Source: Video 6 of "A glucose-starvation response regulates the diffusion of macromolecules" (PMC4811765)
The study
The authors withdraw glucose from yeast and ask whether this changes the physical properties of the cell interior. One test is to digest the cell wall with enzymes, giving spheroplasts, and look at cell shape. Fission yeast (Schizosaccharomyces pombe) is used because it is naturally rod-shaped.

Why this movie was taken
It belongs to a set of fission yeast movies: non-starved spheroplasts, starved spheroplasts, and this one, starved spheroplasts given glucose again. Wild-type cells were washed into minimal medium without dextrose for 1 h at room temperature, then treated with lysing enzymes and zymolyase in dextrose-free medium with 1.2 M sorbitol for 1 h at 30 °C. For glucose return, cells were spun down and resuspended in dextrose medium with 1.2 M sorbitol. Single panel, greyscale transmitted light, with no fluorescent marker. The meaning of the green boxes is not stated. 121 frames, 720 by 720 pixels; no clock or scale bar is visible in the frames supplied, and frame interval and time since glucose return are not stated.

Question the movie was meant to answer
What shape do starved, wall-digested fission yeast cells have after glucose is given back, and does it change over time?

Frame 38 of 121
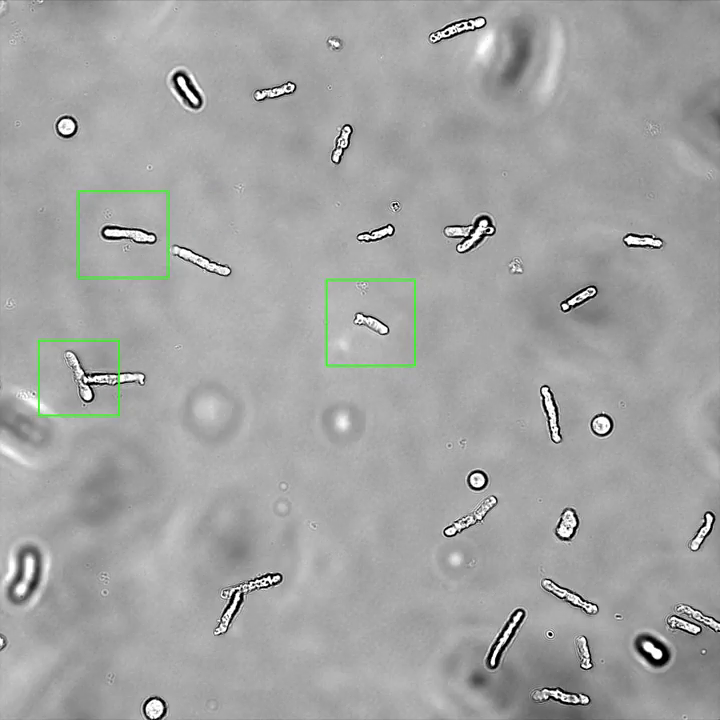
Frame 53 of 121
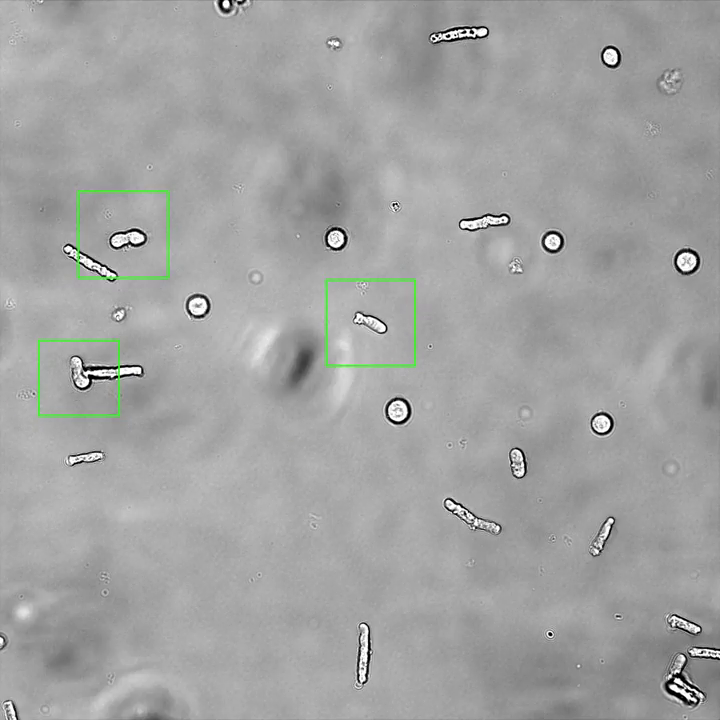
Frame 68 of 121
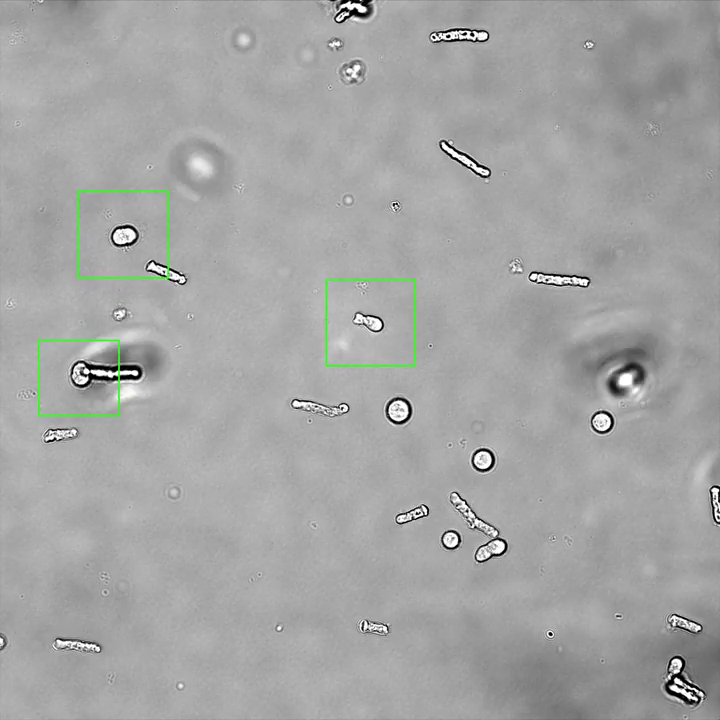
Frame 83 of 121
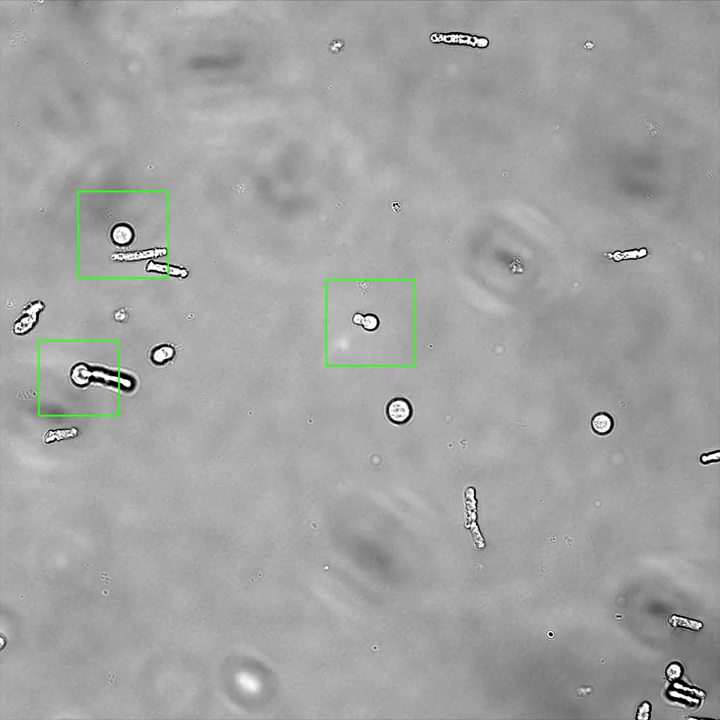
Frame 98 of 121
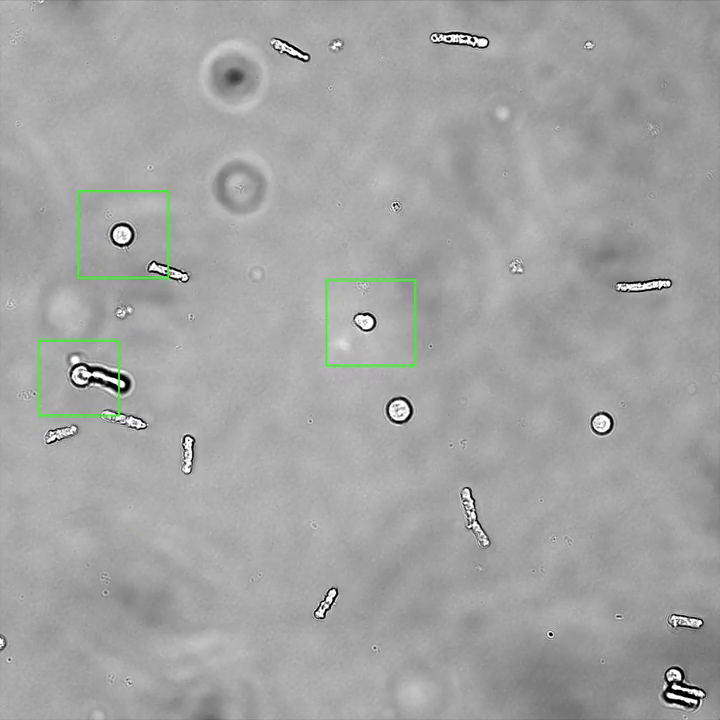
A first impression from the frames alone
Rounding starts at one end and passes along the cell, giving tadpole and unequal-lobed intermediates. Seen: the upper-box rod first has one smooth, rounded end while the other is still narrow (frames 38-45), then becomes a dumbbell (49-55) and then an oval. The free end of the knobbed cell swells while its stuck end stays narrow (66-79). The lower end of the Y base rounds before the upper. The clump cell shows a round head on a neck. A uniformly softening drop would shorten from both ends together. Inference: softening may travel as a front from one pole, set by local cytoplasm, by polar differences in leftover wall (growing ends have newer wall), or by organelle layout. The final spheres lie inside the original rod footprints, so retraction fits better than escape through a hole at one tip.

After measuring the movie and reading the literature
Refed wall-less fission yeast round unevenly
When sugar is returned to starved fission yeast treated to remove their walls, some rods pull into balls in place; of four followed, one clearly swells and shortens from one end only, a second looks similar by eye, and two shorten from both ends, so a softening wave crossing the cell is not shown.

Starved fission yeast without walls stay rod-shaped, and this movie asks what happens when glucose returns. The first reader saw tadpoles and dumbbells and suggested softening that spreads from one pole. The direct tests of that cause, local mobility and a wall stain, cannot be done here, and the shape test goes against it as a rule: of four attached cells followed, two retract at both ends.

The best case for it is the middle-box cell. Its knobbed end stays in place to about a pixel for a hundred frames while the other swells from frame ~56 and draws in by about 17 pixels. The narrow part stays 13-14 pixels wide until about frame 98, and the head-neck boundary moves steadily toward the fixed end. Earlier the other end swung about while this one moved less, as if tethered. The clump cell looks alike by eye, its late end against neighbours, but its neck could not be measured.

The upper-box cell is different. Both ends pull in together over frames 31-49, leaving a waist that later fills. Its left end seems thicker first, but a stricter threshold shrinks that lead from about 5 pixels to 1.5 at frame 41, so most of it is a dark out-of-focus rim; the waist survives. In the Y base the lower end swells first by eye, yet both ends retract and a crossing cell spoils the widths. The frame-93 body has no history.

The reader was right that this is not escape through a hole. In four closely viewed cells of the non-starved fission yeast and refed budding yeast movies, tadpoles come from squeezing out of a visible wall. Here three of three testable cells leave no such wall (about 2 grey levels against 28). None of 16 tracked objects in the starved movie rounds, and three of three neighbouring rods keep their length.

The simplest account, at about 50%, is a body made deformable that rounds from its ends, with an end delayed where it is held. A fixed end is seen in one cell; that holding causes the delay is inferred, and the Y does not fit it well. Patchy residual wall is the strongest rival (25%); a softening front is about 10%.

The paper states the return to spheres in one sentence and Figure 6 shows no refed cells. Munder et al. report glucose-induced rounding of acid-treated rods; the passages read give no end order, though I did not see their stills. What is left as new is a modest description of the shape path in a few cells.

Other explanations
(1) Local residual wall (cap, sleeve or scar ring) yielding unevenly, ~25%. For: knobs, bands and waist, Video 4 walls with similar bands, the speck by the upper cell's waist. Against: no visible ghost, though a thin remnant could be invisible or carried along. 
(2) Softening front from one pole, ~10%. For: a head-neck boundary travels steadily in 1 of 4 cells. Against: a bulb fed by the retracting free end of a held cell gives the same kymograph; 2 of 4 cells retract at both ends. 
(3) Escape through a hole at one tip, ~3%. For: this is how tadpoles form in the 4 cells viewed closely in Videos 3 and 4. Against: no sheath, no movement beyond the rod footprint. 
(4) Focus or tilt: shown to account for much of the upper cell's left-right gap; as an explanation of the middle cell, ~2%. 
Other or mixed causes, ~10%.

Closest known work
Nearest: PMC4850707 (Munder et al. 2016, opened): rod-shaped S. pombe spheroplasts made at low pH with DNP become spherical on return to glucose medium (Figure 5-figure supplement 9, Video 7), and rods slip out of a wall sheath. Same: reversible rounding in sorbitol. Differs: acid/DNP rather than glucose withdrawal; passages read give no end order. Stills and video not seen, so they could show it. 
PMC6857596 (Heimlicher et al. 2019, opened): most acutely glucose-starved S. pombe protoplasts become spherical within 3 h of continued digestion. Same: delayed rounding. Differs: no refeeding; no end order in passages read. 
PMC3240611 (Kelly and Nurse 2011, opened): non-starved spheroplasts are round; no starved intermediates. 
Left as new: only the described shape path, one measured tadpole and one measured two-ended dumbbell without a visible wall ghost.

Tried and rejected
First segmentation used wrong seed coordinates and found nothing, corrected in a check. A threshold test removed most of the upper cell's left-end lead, which an earlier draft treated as part of the support. Clump neck width tried, not separable from neighbours. Y upper width after frame 54 rejected (crossing cell). Middle-cell volume gain (~16%) not interpreted, since a thickening dark rim could cause it; it is not evidence of constant volume either. The survey of drifting shapes (118 detections with many repeats) not turned into a fraction. Frame-93 body dropped.

